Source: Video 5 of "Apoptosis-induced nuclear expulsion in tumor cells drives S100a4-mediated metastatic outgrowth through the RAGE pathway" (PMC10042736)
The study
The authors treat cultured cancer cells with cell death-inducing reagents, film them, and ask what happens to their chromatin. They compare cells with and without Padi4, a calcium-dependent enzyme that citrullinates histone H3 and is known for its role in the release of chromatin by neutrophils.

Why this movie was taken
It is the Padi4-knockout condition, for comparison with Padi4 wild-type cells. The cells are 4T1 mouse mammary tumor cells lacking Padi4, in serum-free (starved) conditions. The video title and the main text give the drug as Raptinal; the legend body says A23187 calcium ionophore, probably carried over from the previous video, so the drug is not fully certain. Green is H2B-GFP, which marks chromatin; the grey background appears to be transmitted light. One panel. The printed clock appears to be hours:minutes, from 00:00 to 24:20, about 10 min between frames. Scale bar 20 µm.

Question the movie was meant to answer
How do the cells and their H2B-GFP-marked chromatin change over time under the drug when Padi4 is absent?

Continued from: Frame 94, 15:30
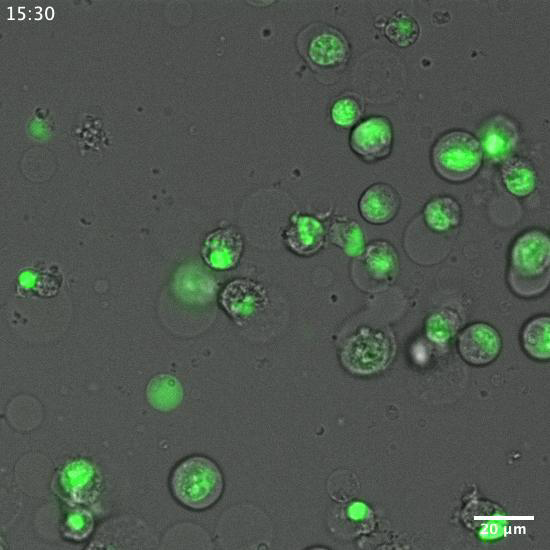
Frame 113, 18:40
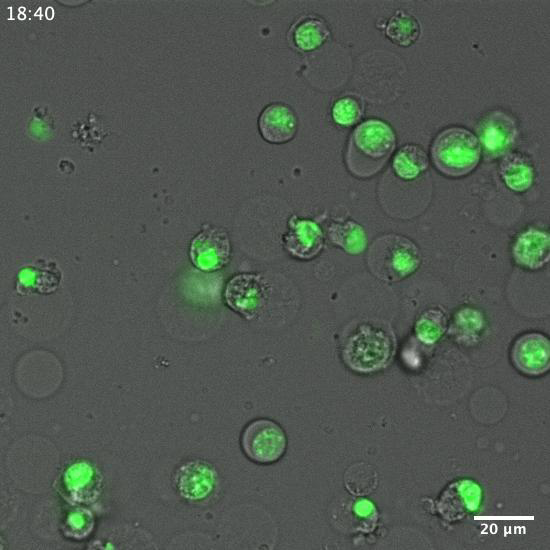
Membrane ballooning reaches more late survivors, and one balloon now breaks away. The large lower-left cell nearer the centre, smooth and 17 µm wide until 16:00, bulges by 16:30 and has a pale balloon beside it at 16:40. The balloon separates by 17:40 and then drifts off alone, so not every balloon stays tethered. It carries no detectable H2B-GFP; chromatin stays behind, coarsely clumped, in a granular body about 13 µm wide. The right-hand pair's lower cell probably takes the same route from 17:00, ending granular and dimmer, while an upper-chain cell slowly lifts a blister from broad chromatin.

A cell right of centre differs: by 16:30 its balloon surrounds it, granules scatter inside the sac, yet chromatin draws into a clump about 9 µm across. Cytoplasmic collapse therefore does not visibly free chromatin here without Padi4.

The central trio's haze dims further without visible spread, still over a blurred cell body, so defocus is the likelier cause, though H2B-GFP loss is possible. The scale-bar remnant leaves the field after 16:40, still round, so its loosening cannot be followed further.

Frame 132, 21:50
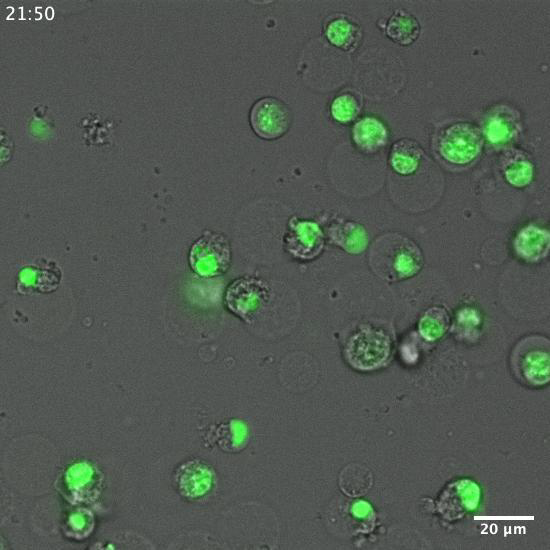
The last smooth survivors are now failing by the same swelling route, while cells that died earlier barely change. The blistered upper-chain cell is first: its blister goes from a teardrop at 18:40 to a pale, round balloon by 19:20, later roughly 19 µm wide, and its H2B-GFP draws from about 14 to 11 µm. A smooth cell drifting up from below the centre fails fastest: round and refractile at 20:20, it is granular ten minutes later and has shrunk from about 16 to 12 µm, with mottled chromatin still inside. Such a sudden loss of volume and density suggests that its plasma membrane gave way or peeled off, though no balloon is seen. The large bright-ringed cell at right loses its refractile rim by 21:20, and the right-edge cell's membrane lifts away from its chromatin. Failing ion control and diluted or leaking cytoplasm would explain these changes.

A body drifting in from the bottom edge carries a sharp chromatin crescent beside vesicles, an apoptotic pattern whose start was not seen. The central haze persists without spreading, and old remnants keep bounded chromatin. So nearly 22 hours without Padi4 bring extensive membrane failure but no clear chromatin release.

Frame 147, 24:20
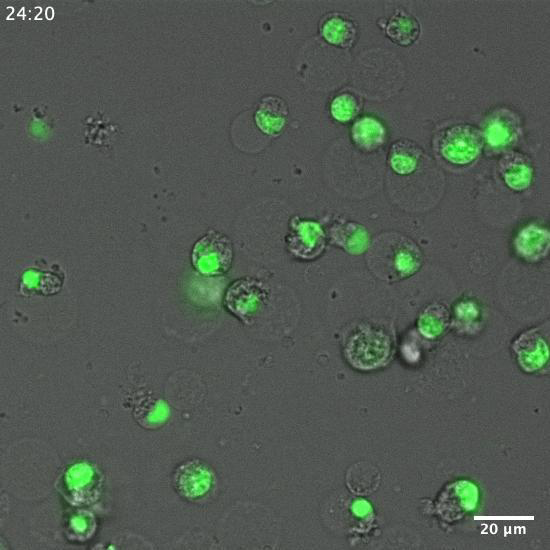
The last clearly smooth survivor loses its intact form, completing the staggered spread of swelling death through this field. This upper-centre cell stays round and about 14 µm wide through 23:00. By 23:30 its rim fades, and by 24:00 a pale balloon has lifted off a granular body 11–13 µm across. Its broad, mottled H2B-GFP draws into a cap on one side, so the nucleus probably shrinks while water fills the lifted membrane, though turning may contribute. The bright-ringed right-edge cell also becomes granular, with curved, clumped chromatin.

The apoptotic body with the chromatin crescent drifts nearly 30 µm with crescent and vesicles unchanged, so its contents are probably held together. An empty balloon drifts up beside it rather than growing from it, again without visible H2B-GFP.

Older remnants and the haze barely change. Over 24 hours without Padi4, cells bleb, condense and balloon, but no clear chromatin release is seen. This fits a need for Padi4, but only the wild-type comparison can test it, and H2B-GFP could miss dilute chromatin.

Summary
Padi4-knockout 4T1 cells die asynchronously over 24 hours. At 00:00 most are round and H2B-GFP fills broad, mottled nuclei. By 01:00 about a third bleb violently or break into vesicles beside chromatin-rich bodies, and chromatin condenses into crescents, caps or balls (02:00). This resembles apoptosis, probably caspase-driven actomyosin contraction, although no caspase was measured. Some cells bleb and recover, and some bodies take their vesicles back in.

Mainly from about 05:20 water appears to take over from contraction. Cells lose their refractile rim, turn granular and grow pale balloons up to about 20 µm wide, probably as ion pumping fails and plasma membrane lifts away (09:30). In other cells Raptinal also shuts down mitochondrial function (PMC6642130), which could starve the pumps of ATP. Late survivors take this route until 24:00, many without fragmenting first. Their H2B-GFP usually shrinks or clumps inside the granular body. Loose cells drift in and out, so not every history is complete.

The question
Without Padi4, chromatin condenses, clumps or forms caps, and stays in bounded masses as cells bleb and balloon. No clear release is seen. Five balloons at 24:20 carry no H2B-GFP above background. The edgeless central haze from 14:30 overlies a blurred cell body, so it is probably a cell lifted out of focus.

The wild-type Raptinal movie looks different: H2B-GFP enters many vesicles by 01:00 and evenly fills swollen balloons later, all five sampled lying well above background at 24:20. This supports a role for Padi4 in dispersing chromatin during death. Each condition is one field, reporter brightness differs, and dilute chromatin could escape detection; replicates and rescue with active Padi4 are needed. The drug is probably Raptinal: this movie matches the wild-type Raptinal one in length and blebbing, whereas both ionophore movies are shorter and wild-type cells under ionophore swell into H2B-GFP clouds with little fragmentation.

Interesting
Knockout cells also die later. At 01:00 roughly four-fifths of wild-type cells bleb or have broken up, against about a third here, and smooth knockout cells last until 23:00. Padi4 loss may slow death itself, or the clones may differ in drug sensitivity. The difference is clear in these two fields, its cause a guess. Titles of related videos say caspase-3 knockdown mimics Padi4 loss under navitoclax, so a caspase-3 reporter in both genotypes would be a useful test.

One remnant loosens its chromatin without Padi4. Near the scale bar its H2B-GFP spreads from about 8.5 to 12 µm between 06:00 and 12:00 and fills its sac evenly, its sharp rim in focus and its summed signal nearly constant from 07:30. A control remnant stays near 8 µm. I am fairly sure of the spreading, less so whether DNA or only freed H2B-GFP moved; the body's genotype is assumed. DNA, lamin and citrullinated-H3 labels would help.

One cell in the right trio holds a metaphase-like plate, seen edge-on at 03:20 and as a ring at 04:00, and stays without anaphase until it leaves focus near 09:00. The drug or energy loss may arrest mitosis while delaying death; a spindle marker and a no-drug control would test this.

